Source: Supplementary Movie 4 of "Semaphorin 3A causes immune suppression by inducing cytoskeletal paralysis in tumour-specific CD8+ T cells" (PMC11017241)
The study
The authors ask whether Sema3A, a secreted guidance protein that can be made in tumours, acts on activated CD8+ T cells through the receptor neuropilin-1, using mouse tumour models, live imaging of T cells and patient kidney tumour samples.

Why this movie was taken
To watch filamentous actin (F-actin) in living cells when Sema3A is added. The cells are mouse OT-I CD8+ T cells expressing LifeAct, a fluorescent F-actin reporter, activated for 48 h and placed on an activating surface coated with ICAM-1 and anti-CD3. Left: confocal LifeAct signal in false colour, dark purple (low) to yellow (high). Right: bright-field of the same frames. One frame per 10 s, 62 frames, printed clock 00:00 to 10:10 (min:s). Recombinant Sema3A is added to the medium after 5 min (frame 31); a printed label '+ Sema3A' marks its presence. Scale bar 10 µm.

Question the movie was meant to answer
Do the shape, the edge activity and the F-actin signal of these T cells differ before and after Sema3A is added, and if so how?

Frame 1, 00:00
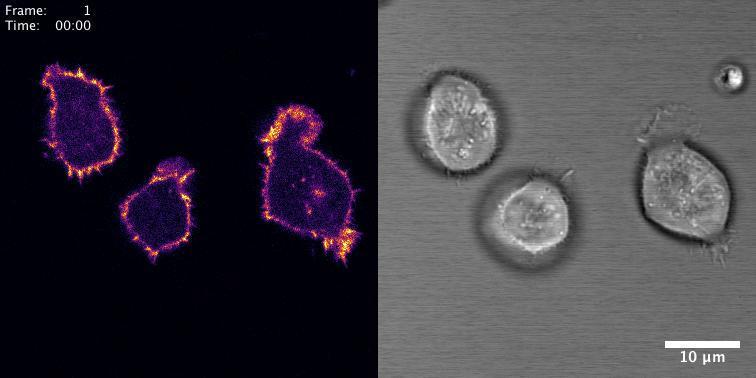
These activated cytotoxic T cells are held between two cues: ICAM-1, which binds the integrin LFA-1, and anti-CD3, which triggers the T-cell receptor. In T cells generally, both drive actin assembly. Branched, Arp2/3-built networks push out thin lamellipodia, bundled filaments support spikes, and a contractile actomyosin cortex shapes the body, so the cell can crawl, spread or build a synapse. Sema3A will test whether signalling through neuropilin-1, typically with a plexin co-receptor, alters this machinery. In neurons the same ligand collapses growth cones by dismantling and reorganising actin.

Before Sema3A, the three cells already have active-looking, uneven edges. LifeAct concentrates in a thin cortical rim studded with short spikes, while the interior is dim apart from a few actin spots in the largest cell. That cell is polarised: a broad, actin-rich protrusion extends from one end and a spiky tuft from the other. The protrusion is barely visible in bright-field, as expected of a thin sheet; the tuft may be a trailing, adherent rear, but one frame cannot show direction. The middle cell has a smaller, fainter sheet beside a spike, and the third is mostly a compact oval with fine projections. This variation makes each cell its own best baseline.

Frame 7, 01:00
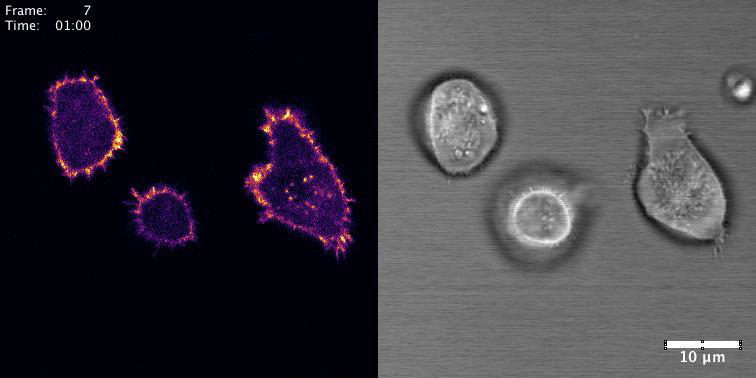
Before any Sema3A, the cells are already building and dismantling protrusions within tens of seconds, so retraction alone will not be evidence of a response. In the largest cell, F-actin stays concentrated at the tip of the upper protrusion while its dim interior widens and joins the cell body, suggesting that cytoplasm is filling a sheet first pushed out by branched actin. The opposite tuft fans into a sheet by 00:20 and then shrinks, which weakens my reading of it as a trailing rear; a new actin-rich bulge forms on the flank by 01:00. These sites may compete for actin and its Rac-driven nucleators. Two or three interior actin spots persist, and others come and go. They could be endocytic or adhesive, or the foci that WASP builds at receptor microclusters in T cells on anti-CD3 and ICAM-1 (PMC4355629). A diffuse F-actin patch beside them brightens at 00:20-00:30 and fades by 00:40.

The middle cell's sheet also spreads briefly, then withdraws by about 00:40, and the cell becomes smaller, rounder and spiky: its footprint falls by nearly 40% in this minute. Cortical contraction or weak adhesion could explain this, though a blurred projection in bright-field suggests part of the cell now lies outside the confocal plane. The third cell withdraws its small tip but remains oval.

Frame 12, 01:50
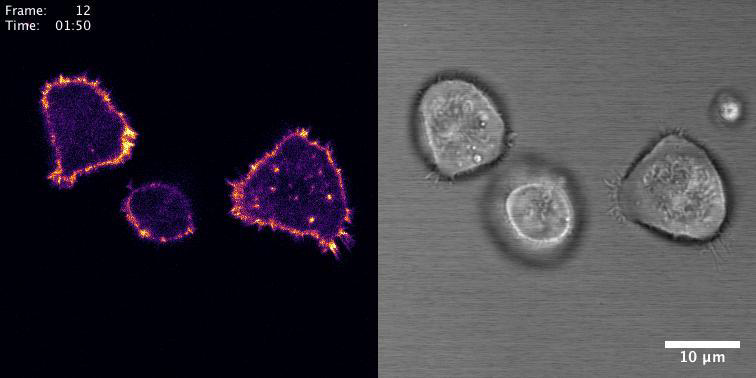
The largest cell, still without Sema3A, is switching its dominant protrusion. After a last burst of F-actin at 01:10, its upper protrusion withdraws by 2-3 µm and loses most of its bright tip, while the flank bulge advances about 2 µm into a broad, spiky sheet. The concave edge between them fills out, leaving the cell triangular. This see-saw fits the proposed competition for actin and Rac-driven nucleators, although membrane tension or cytoplasm pushed from the retracting side could also link the two. The opposite tuft keeps its spikes, probably as a persistent adhesion site. The interior actin spots scatter from their cluster, so they are not a fixed structure.

The third cell is no longer a quiet oval: it spreads into an angular shape, with F-actin enriched at an advancing edge and a spiky corner, and a weaker, straighter rim between corners that suggests cortical tension. The middle cell loses its spike cluster and becomes smoother, its F-actin shifting along the rim. Baseline remodelling therefore differs from cell to cell.

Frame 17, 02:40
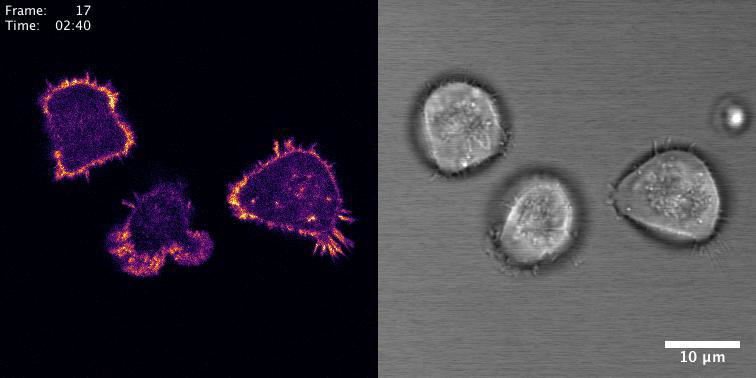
The middle cell, still without Sema3A, switches from a quiet oval to building protrusions. F-actin first thickens along the rim where it was already gathering. From 02:10 a broad sheet pushes out there, reaching about 4 µm by 02:40, while a spiky corner nearby rounds into a second lobe. LifeAct fills both sheets while the far rim dims, which fits Rac- and Arp2/3-driven branched actin assembling on one side. Firmer contact with ICAM-1 or anti-CD3 may have triggered it, but adhesion is not visible here.

The third cell shows how brief such sheets can be: its flank lamellipodium peaks near 02:10, then folds back within about 20 s, leaving a blunt, actin-lined corner.

The largest cell keeps withdrawing its upper protrusion, leaving spikes that may be retraction fibres, while its flank narrows into a smoother, F-actin-rich nose without clearly advancing. This weakens my simple see-saw idea: retraction can continue without matching growth. Most of its interior actin spots fade by 02:30, with dimmer patches appearing at 02:40, consistent with rapid turnover.

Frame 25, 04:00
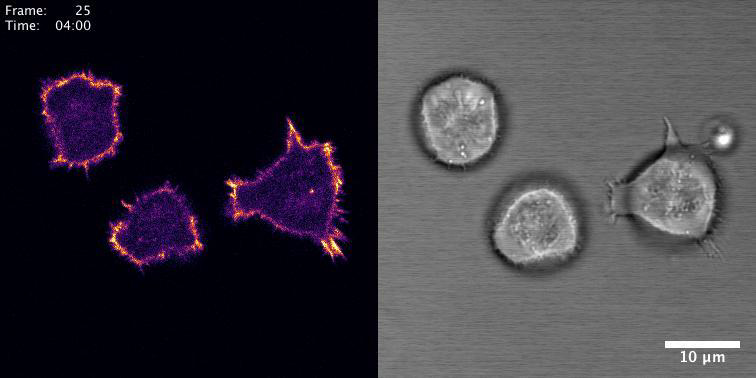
The largest cell, still without Sema3A, now protrudes in several directions at once. Its upper spikes give way to one F-actin-rich spike, which lengthens from 03:10 and carries its tip about 3 µm outward. A thin sheet then opens beside it, so my retraction-fibre reading does not suit this spike; bundled actin growing from a Rac-driven network is more likely. The flank nose sharpens to a point, then by 03:50 flares into a foot about 5 µm wide. Its end barely advances while the adjoining edges turn concave, suggesting an anchored contact, probably through LFA-1, with tense cortex between adhesions. A diffuse central F-actin patch brightens around 02:50-03:10 and fades, leaving one clear interior spot at 04:00.

The middle cell's sheets fold back mostly by 03:10, the second lobe more slowly, and F-actin returns to a compact, spiky rim. The third cell makes and loses a short corner spike. Rapid collapse is therefore part of the baseline.

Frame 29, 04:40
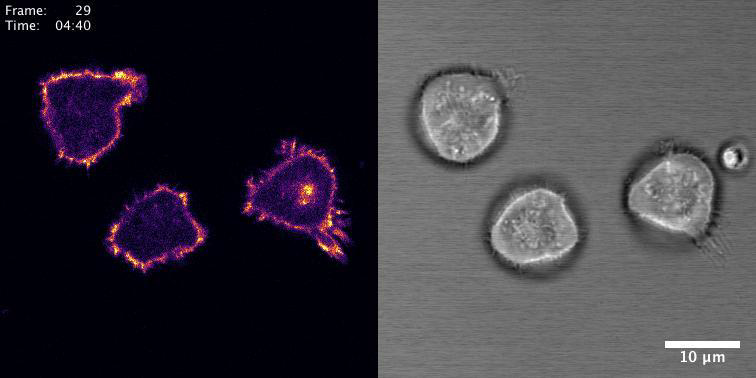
The largest cell lets go of two protrusions and contracts, still before Sema3A. After 04:10 its flank foot withdraws by about 2 µm, leaving a blunt, spiky end. The upper spike also shortens and by 04:30 collapses into a small ruffled remnant, as the tense concave edge between them fills out. Any anchorage of that foot was therefore short-lived. Myosin-driven cortical contraction with release of adhesions is a likely cause, while the opposite spiky tuft stays extended.

As these sites withdraw, a central F-actin patch appears at 04:20, brightens clearly by 04:30 and is still strong at 04:40, slightly more compact. It resembles the fainter diffuse patches at 00:20-00:30 and around 03:00, so this cell assembles such patches repeatedly. Actin may be redeployed to an Arp2/3-built focus at the contact surface or around the centrosome; an actomyosin cluster is also possible, and LifeAct cannot separate these.

The third cell does the reverse, pushing a corner out by about 3 µm into a thin, ruffled, F-actin-rich lobe. The middle cell only reshapes its corners. The largest cell will thus meet Sema3A already retracted, which complicates its before-and-after comparison.

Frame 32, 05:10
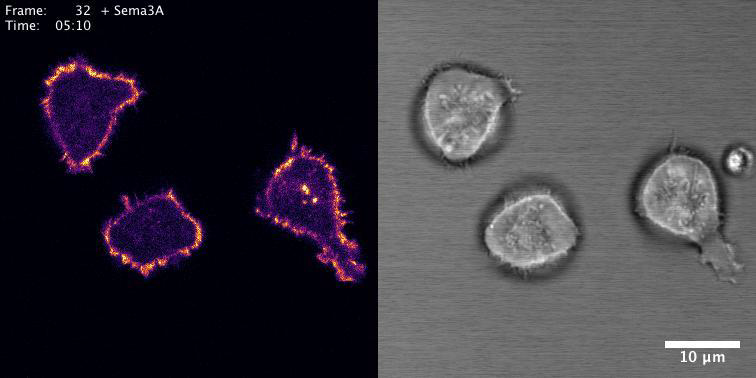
The largest cell is swinging its protrusive effort to the opposite end, and the switch starts before Sema3A arrives. By 04:50 its spiky tuft is filling in between the spikes. By 05:10 it is a broad, ruffled sheet on a short stalk, its tip about 3 µm further out and visible in bright-field too. Branched actin probably spread from this long-lived site, while the flank foot withdraws almost completely and the body rounds up behind it. The central F-actin patch peaks at 04:50, then breaks into two or three compact spots. That weakens a single centrosomal focus and fits short-lived actin foci, although their height in the cell is unknown.

The third cell keeps pushing its thin lobe out until 05:00, a further 1.3 µm or so, then draws the tip back about 1.5 µm by 05:10 into a smoother, blunt corner, probably as cortex and cytoplasm move into it. Its far end is meanwhile tapering, a narrowing that also begins before Sema3A. The middle cell flattens its upper pole and stays a spiky oval.

After roughly 10 s of Sema3A no collapse is visible beyond ordinary baseline retraction. Diffusion and receptor signalling have barely had time to act, and the new sheet, begun earlier, is a useful test of what follows.

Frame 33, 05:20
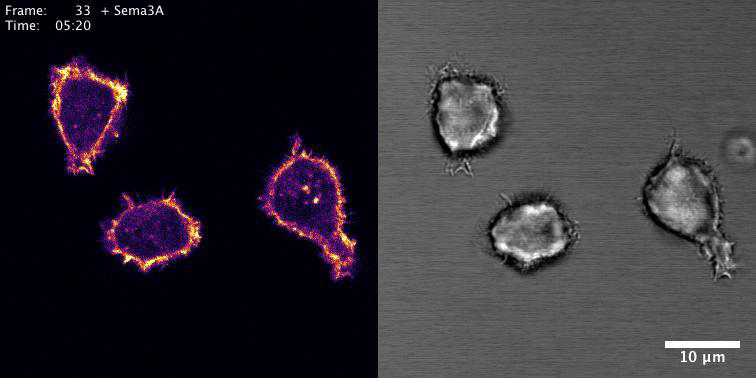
Within about 20 s of Sema3A addition all three cells draw in together. In only 10 s the third cell's footprint falls by about 10%, the middle cell's by 7% and the largest cell's by 4%. In the third cell the blunt corner withdraws nearly 2 µm and the opposite flank about 1 µm, while LifeAct thickens and brightens there. A dim fringe and an actin spot lie outside its sharper rim, and its narrow end, already tapering, resolves into a forked foot, probably membrane still tethered to the surface. The largest cell's new sheet narrows into a spiky stalk; its interior actin spots stay where they were at 05:10.

A fast contractile or de-adhesive response is plausible. In neuroblastoma growth cones Sema3A raises RhoA activity within 30 s (PMC4549648), and plexins inactivate Rap, a key activator of integrins (PMC3787391). In the study's companion interference-reflection movie, another T cell starts losing surface contact within seconds of Sema3A.

LifeAct rims are some 12-16% brighter while the empty background is unchanged, so Sema3A has not abolished F-actin. However, bright-field focus shifts abruptly here, bringing spikes on the surface into sharp view, so a section nearer the substrate could supply much of the brightening and some of the narrowing. Shrinkage of this size also occurs before Sema3A.

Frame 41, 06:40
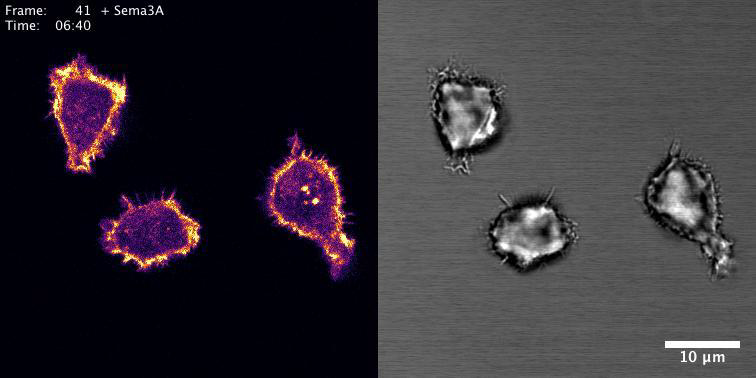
Within the first 100 s or so of Sema3A, all three cells stop remodelling their edges. They draw in slightly more by 05:30, then freeze: each cell had exchanged 11-16 µm² of footprint every 10 s, gained plus lost, but now exchanges about 3 µm², much of it probably measurement noise. Outlines and most spikes barely move and no new lamellipodium opens. A brief contraction followed by arrest fits better than continuing collapse, and one focus shift cannot explain the sustained stillness.

F-actin persists: the rims are about a quarter brighter than at 05:10, and the largest cell's interior spots, previously short-lived, stay in place. That cell's stalk tip dims by 05:30 although bright-field still shows it extended, so local actin loss or tilting out of the section is possible.

Myosin II may hold the arrest. In the study's companion interference-reflection movie, a T cell that has lost most of its contact after Sema3A re-spreads about a minute after the myosin II inhibitor blebbistatin is added. Anchored spikes under steady cortical tension could look like this; reduced Rac-driven assembly or slower filament turnover could contribute, but LifeAct reports none of these.

Bright-field interiors are also nearly static after 05:30, suggesting a wider arrest. Without a vehicle control in this movie, disturbance or stress from the addition remains possible.

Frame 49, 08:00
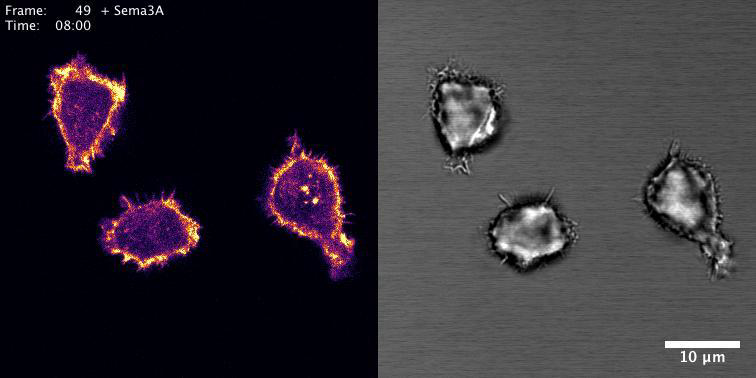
The cells remain arrested 3 min into Sema3A exposure, neither resuming protrusion nor progressing to further collapse. From 06:40 to 08:00 their outlines, individual spikes and the forked foot of the third cell stay in place, an interval in which they earlier made and folded whole sheets.

LifeAct remains strong in the rims, so there is no sign of wholesale F-actin disassembly. The largest cell's brightest interior actin spots have not moved or vanished, whereas before Sema3A most spots were lost within a minute. Slowed filament turnover could explain this, but so could balanced turnover at fixed sites.

Actomyosin tension need not round the cells further: if the spikes and stalk stay adherent, a contracted cortex pulling against them would simply hold its shape. That fits the blebbistatin rescue in the companion movie, but this movie measures neither tension nor adhesion.

Bright-field interiors are equally still. Loss of Rac-driven protrusion alone would not readily stop organelle movement, so stress or fixation-like damage stays open here, although no swelling or blebbing is visible. The companion cell's recovery shows that arrest with Sema3A present can be reversible.

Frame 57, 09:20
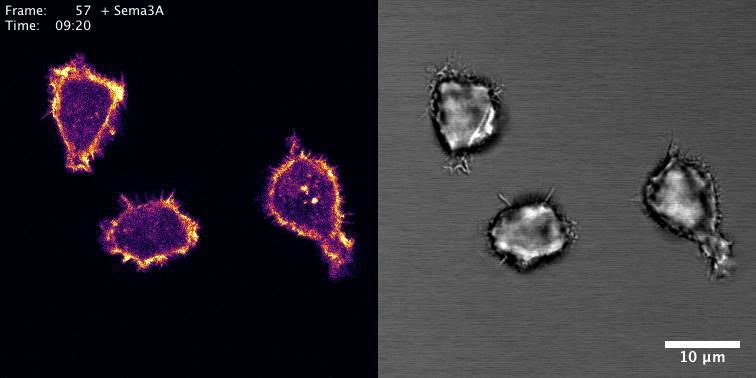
The cells stay arrested more than 4 min after Sema3A addition, with no recovery of protrusion and no delayed collapse. From 08:00 to 09:20 all three keep the same outlines, down to individual spikes and the third cell's forked foot. LifeAct remains strong in the cortex, so F-actin is largely retained. If receptor signalling is responsible, it has not adapted on this timescale. A sustained, myosin-dependent hold on an adherent cortex is the reading best supported by the companion movie, with slower assembly and turnover as possible contributors; the equally static bright-field interiors keep a general stress or fixation-like effect possible.

At 08:10 and 08:50 the rims briefly look sharper, some of the largest cell's actin spots fade and its dim stalk tip lights up, then all return in place, which points to small focus shifts rather than actin remodelling. F-actin is therefore still present in that tip, and its dimming by 05:30 was at least partly optical. These small shifts leave the rims about as bright and the footprints within about 5%, so they do not reproduce the whole change at 05:20, but that focus shift was larger. The lasting stillness remains the firmer difference from baseline.

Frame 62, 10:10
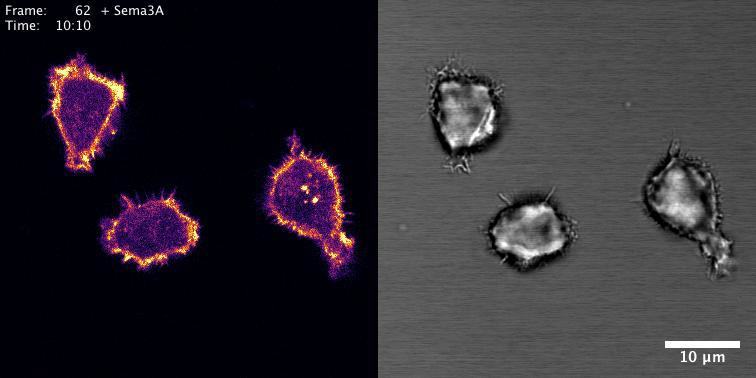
The cells stay arrested to the end of the movie, about 5 min after Sema3A addition, with no new lamellipodium, further collapse or recovery. Their cortical F-actin and fine spikes stay in place, and the largest cell's main interior actin spots lie within a fraction of a micrometre of where they were at 05:10. Loose particles drift past in the medium, so the stillness belongs to the cells, not the recording.

Before Sema3A, each cell repeatedly built and folded protrusions; afterwards, all three hold slightly drawn-in, spiky shapes with strong LifeAct in the rim. The clearest difference is therefore lost edge dynamics, not lost F-actin. Neuropilin-1-plexin signalling to RhoA and myosin II is the leading explanation: in companion movies, blebbistatin added after Sema3A restores spreading, and a cell given blebbistatin first keeps moving when Sema3A follows. That second cell also kept moving when blebbistatin was added, so adding reagent does not by itself stop these cells. Each is one cell seen by interference reflection, however, and neither explains the static bright-field interiors here. Blebbistatin, vehicle and neuropilin-1-deficient controls in this LifeAct assay, plus photobleaching, would test the link.

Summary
ICAM-1 engages the integrin LFA-1 and anti-CD3 triggers the T-cell receptor. In T cells generally, both drive actin assembly, with branched networks pushing out sheets, bundles supporting spikes and actomyosin tensing the cortex. Before Sema3A, all three cells remodelled their edges, each at its own pace. The largest cell withdrew its upper protrusion after 01:10, flared a flank foot by 03:50, retracted it after 04:10 and extended a ruffled sheet at the opposite end by 05:10. The middle cell pushed out two sheets by 02:40 and folded most back by 03:10. The third cell made short-lived lobes and corners.

Between 05:10 and 05:30, within about 30 s of addition, the three footprints fell by 9-13% as bright-field focus also shifted. From 05:30 to 10:10 outlines, spikes and the main interior actin spots stayed almost fixed. The cells kept a strong F-actin rim and neither collapsed further nor recovered. Companion interference-reflection movies suggest that the hold needs myosin II: blebbistatin restores spreading after Sema3A and, given first, lets a cell keep moving. This movie does not test that, nor Rac activity or filament turnover.

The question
Yes, they differ; the movie answers partly. Edge activity changes most clearly: each cell exchanged 11-16 µm² of footprint per 10 s before, and about 3 µm², near the measurement noise, from 05:30 to 10:10. Shape changes modestly: the third cell narrows and the largest cell's sheet becomes a stalk, but the third cell was already tapering, and the three cells shrank together by a similar amount at 00:10-00:30. They rebuilt then and do not now. F-actin is retained: rims read about a quarter brighter and total LifeAct in the section 30-60% higher, with background unchanged, but the focus shift makes a true increase uncertain. The arrest outlasts any single focus change. With three cells and no vehicle or neuropilin-1-deficient control, the movie shows timing, not that Sema3A signalling is the cause.

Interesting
1. Bright-field interiors become nearly static along with the edges, and their fine granular texture gives way to smooth patches. Organelle transport may stop too, through stress, fixation-like damage or broad signalling. I am confident of the stillness, but less so of the texture, given the focus shift. The companion cell's recovery with blebbistatin argues against damage as a necessary part of Sema3A arrest. Vehicle, a viability dye, organelle tracking, and blebbistatin added to these LifeAct cells would test this.

2. The largest cell's interior actin spots mostly last a minute or less before Sema3A, but the two brightest stay in place from 05:10 to 10:10. WASP-built foci at receptor clusters (PMC4355629) are one candidate; slowed turnover or balanced turnover at anchored sites could explain the persistence. Confidence is moderate, as it is one cell. Photobleaching would separate them, and WASP and phospho-cofilin staining would test candidate routes.

3. Before Sema3A, that cell assembles diffuse F-actin patches in its interior three times (00:20-00:30, about 03:00, and most strongly 04:20-04:50). The last coincides with retraction of its flank foot and upper spike, so actin or nucleators may be redeployed from edge to interior, but across the baseline the patches do not reliably track retraction. Confidence in that link is low, and their height is unknown. Volumetric imaging with Arp2/3, myosin and centrosome markers, plus Arp2/3 inhibition, would test this.

